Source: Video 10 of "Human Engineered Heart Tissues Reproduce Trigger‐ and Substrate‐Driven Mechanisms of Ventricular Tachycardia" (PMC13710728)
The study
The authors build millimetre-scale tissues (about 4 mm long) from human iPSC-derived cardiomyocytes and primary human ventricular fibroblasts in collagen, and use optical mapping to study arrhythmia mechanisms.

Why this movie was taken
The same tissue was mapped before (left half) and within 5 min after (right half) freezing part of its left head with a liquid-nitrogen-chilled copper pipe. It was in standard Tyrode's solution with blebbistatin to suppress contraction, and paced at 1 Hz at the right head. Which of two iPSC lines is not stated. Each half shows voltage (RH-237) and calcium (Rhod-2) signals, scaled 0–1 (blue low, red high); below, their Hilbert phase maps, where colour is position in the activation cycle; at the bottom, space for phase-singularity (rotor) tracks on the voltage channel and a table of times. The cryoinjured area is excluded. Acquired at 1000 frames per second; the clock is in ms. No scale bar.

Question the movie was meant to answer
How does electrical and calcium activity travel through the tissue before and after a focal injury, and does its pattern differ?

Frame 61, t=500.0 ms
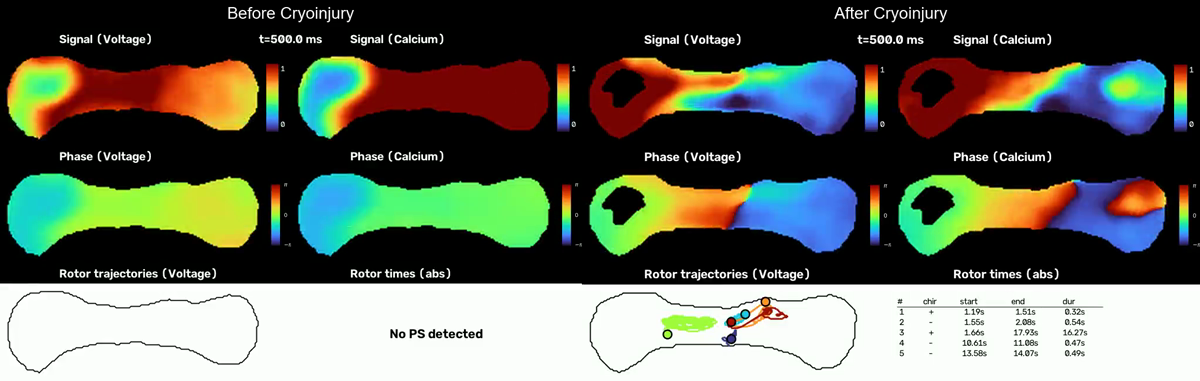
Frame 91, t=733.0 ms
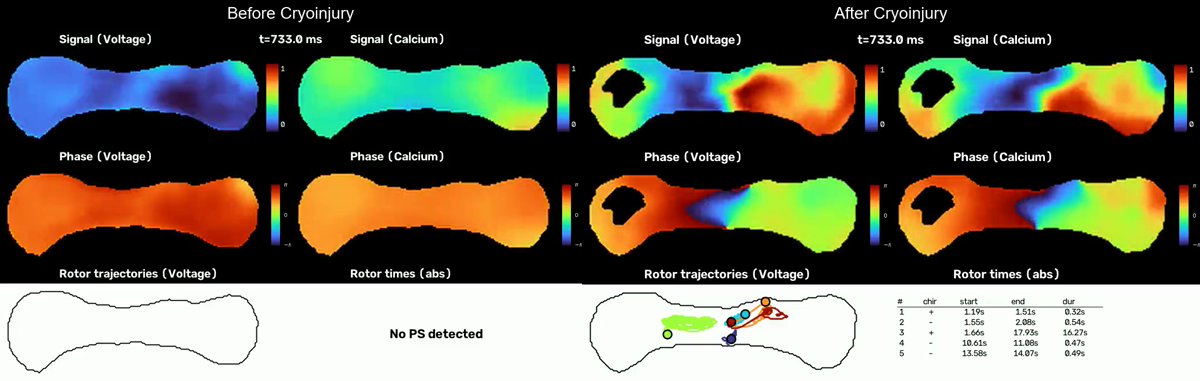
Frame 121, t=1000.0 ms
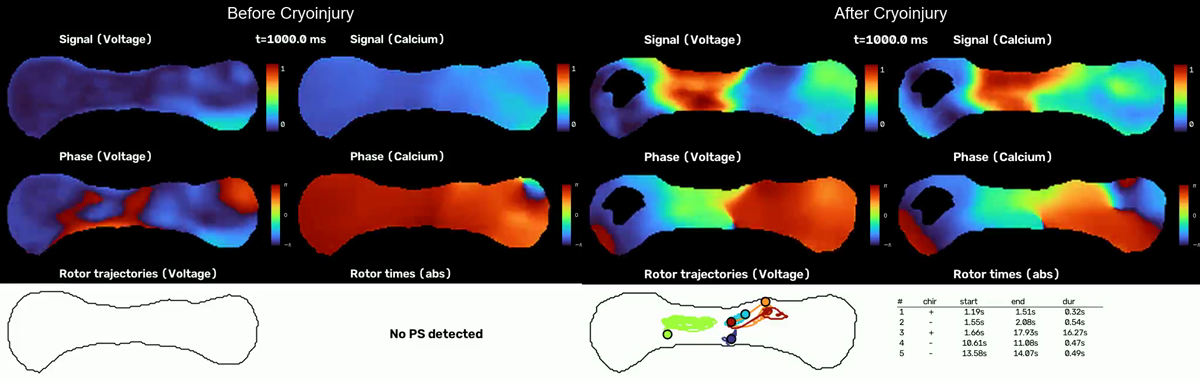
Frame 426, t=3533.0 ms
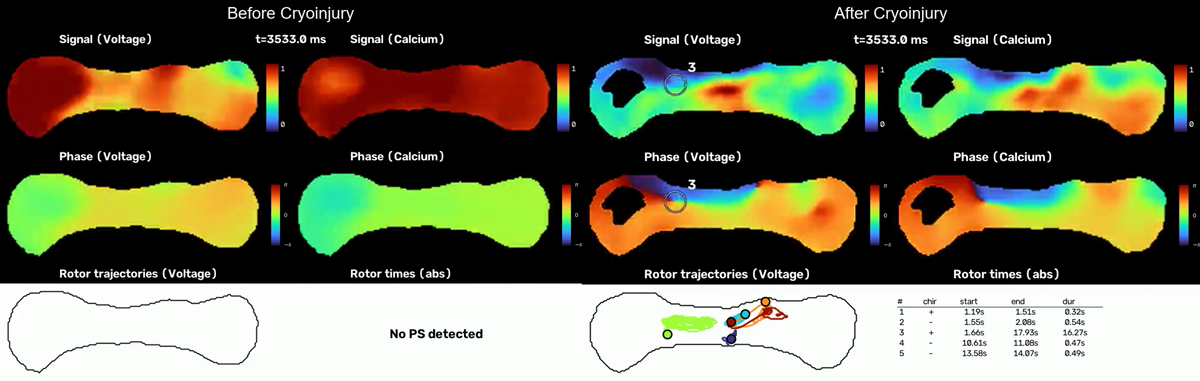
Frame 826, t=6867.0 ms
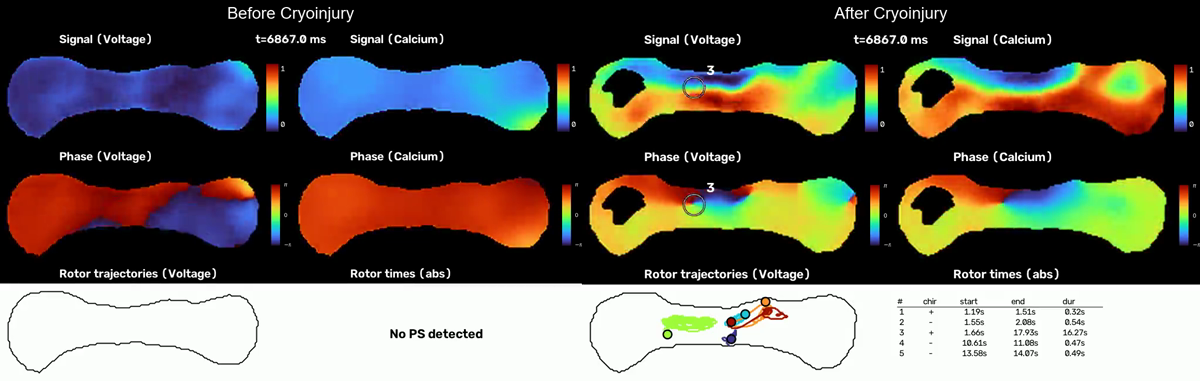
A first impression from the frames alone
The pre-beat voltage rise alternates from beat to beat, opposite to leftover Rhod-2 at the same head. Seen: at matched stages of the 1 Hz cycle, the paced head's pre-beat RH-237 rise is weak at 2067 ms, strong at 3067, weak at 4100, strong at 5133, weak at 6133, strong at 7200 and weak at 8200. Rhod-2 at the lower edge goes the other way: raised at 2067 and 4100, slightly raised at 6133 and 8200, and low at 3067, 5133 and 7200. Later the order slips: strong near 10.27, 12.3, 15.4 and 17.4 s, weak near 13.3 and 16.4 s. The left-head kymograph shows 18 evenly spaced beats, so the main beat does not alternate visibly. Established: RH-237 emission usually falls with depolarisation and is inverted for display, while Rhod-2 rises with calcium. Inference: a shared change in fluorescence (residual motion, illumination, dye crosstalk) would therefore appear as opposite voltage and calcium changes, and is a leading explanation. A local oscillator is the biological alternative. An oscillation near 0.5 or 1.5 Hz sampled by 1 Hz beats would alternate this way, and imperfect tuning would explain the slips. This refines the earlier pacemaker-like drift idea.

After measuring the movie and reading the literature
Voltage–calcium seesaw at paced head looks artefactual
Before injury, the stimulated end of one lab-grown heart tissue shows voltage and calcium signals swinging in opposite directions, often on alternate beats, which is better explained by that end changing brightness in both cameras at once than by its cells doing something electrical, although movement itself could not be seen.

What cannot be tested comes first: there are no raw images, so movement was not seen, and Figure 8 could not be opened. The cause below is inferred; the pattern is measured.

Each paced beat should sweep from the stimulated right head to the left and leave the tissue quiet until the next stimulus. In this before-injury recording the left head does so for 18 of 18 beats. The right head does not. Its voltage signal climbs between beats and its calcium signal has a late hump after some of them.

The first reader's numbers hold at 7 of 7 early frames. Half a second after the beat, calcium alternates (lag-1 -0.72, p=.001) and voltage less so (-0.49, p=.04). The order slips near beats 10-11 and 13-15. One correction: this is mid-diastole. Just before the beat, voltage does not alternate significantly (p=.33).

The two dyes oppose each other at zero lag more than any of 5,000 beat shuffles. The calcium excess predicts 70-77% of the voltage excess in beats not used for fitting, and subtracting it removes the alternation. The voltage peak rides up with the preceding baseline (r=.84); the calcium peak does not (r=.01). If RH-237 is shown inverted, as is usual, both raw signals brightened together. A depolarisation should not lower calcium. I therefore favour a brightness change of the tissue end.

The shared change peaks 0.3-0.5 s after the beat in 16 of 16 cycles, tighter than any of 2,000 simulated free oscillators. So the proposed independent half-hertz oscillator is disfavoured. Residual contraction, rocking or focus change would fit a construct that the authors call buoyant.

Several results go the other way. About 29% of the voltage excess is unshared, pre-beat voltage spread falls only from .105 to .088 on subtraction, and the right neck lags by about 100 ms. Among four other uninjured or control recordings, only VideoS8b shows the opposition (r=-0.65), and it is irregular, with a weaker one at its left head. VideoS8c, VideoS5 and VideoS3 do not show it clearly, and none alternates regularly. Processing alone is thus unlikely, but so is any general property of paced heads.

The text, legends and supplements read do not report this signal. Supplementary Figure 7 shows regular control traces in another cohort. The nearest opened paper, PMC10952556, already describes baseline distortion by motion with spared upstrokes. Only this instance and its alternation are left as new.

The lesson is modest: in this recording, right-head diastolic phase should not be read as electrical activity without raw images. Whether that matters after injury is untested.

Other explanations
1. Real local membrane-voltage oscillator near 0.5 Hz, about 10%. For: V ramps into the beat, broad power at .47-.67 Hz, unshared 29%. Against: 16 of 16 peaks beat-locked; opposite signs at zero lag. Test needed: microelectrode (not possible).
2. True local calcium-decay alternans with a voltage effect, about 8%. For: late Ca strictly alternates over beats 2-9. Against: Ca peak does not alternate (lag-1 +.04); no alternation at left; opposite large V change through diastole.
3. Stimulus-wire effect (bubble, field, wire movement), about 7%: location fits and field-paced VideoS5 is clean; against, VideoS8c is clean with point pacing. Not separable from motion here.
4. Dye crosstalk alone, under 5%: negligible for this dye pair in another rig (PMC6876868); not tested in this one.
5. Lamp flicker, under 3%: the left head would share it.
6. Processing: per-pixel 0-1 scaling and baseline fitting can enlarge the effect; they are shared by the clean recordings and the clean left head.
7. Video colour or compression error: unlikely given the flat left head.

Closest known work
Nearest: PMC10952556 (opened, passages), review of optical mapping in contracting hearts. Same: motion, illumination and dye loading distort baseline and repolarisation, spare the upstroke, and common artefacts cancel between two channels. It also says calcium signals suffer less, matching the smaller Ca excess here. Different: whole hearts and ratiometric voltage dye; no beat-to-beat alternation in passages read. What is left as new: only this instance, its alternation and its location at one end of an engineered tissue.
PMC6876868 (opened, passages): same dye pair with negligible crosstalk; perfused hearts; no such opposition in passages read.
Abstracts only: PMC7264405 and PMC6224482 (motion tracking, rabbit hearts), PMC13250515 (lifetime imaging against motion), PMC8828044 (asymmetrically paced engineered tissue).

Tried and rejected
Free 0.35-0.8 Hz oscillator: simulated beat-locking at most .84 versus .92. Travelling wave: no lag in the head, about 100 ms in the right neck, unresolved. Pre-beat V alternation: not significant. VideoS3 mid reference: overlaid markers corrupt the trace, r not used. After injury, right head 0.2-0.85 Hz V-Ca r=-0.25 and right neck -0.39, versus +0.94 and +0.61 at left: suggestive only, since real conduction differences in tachycardia could do this. Left-head excess correlations vary in sign (+0.63 main, -0.36 S8b, -0.50 S5) at small SD (.005-.054), so r alone is not diagnostic without size.

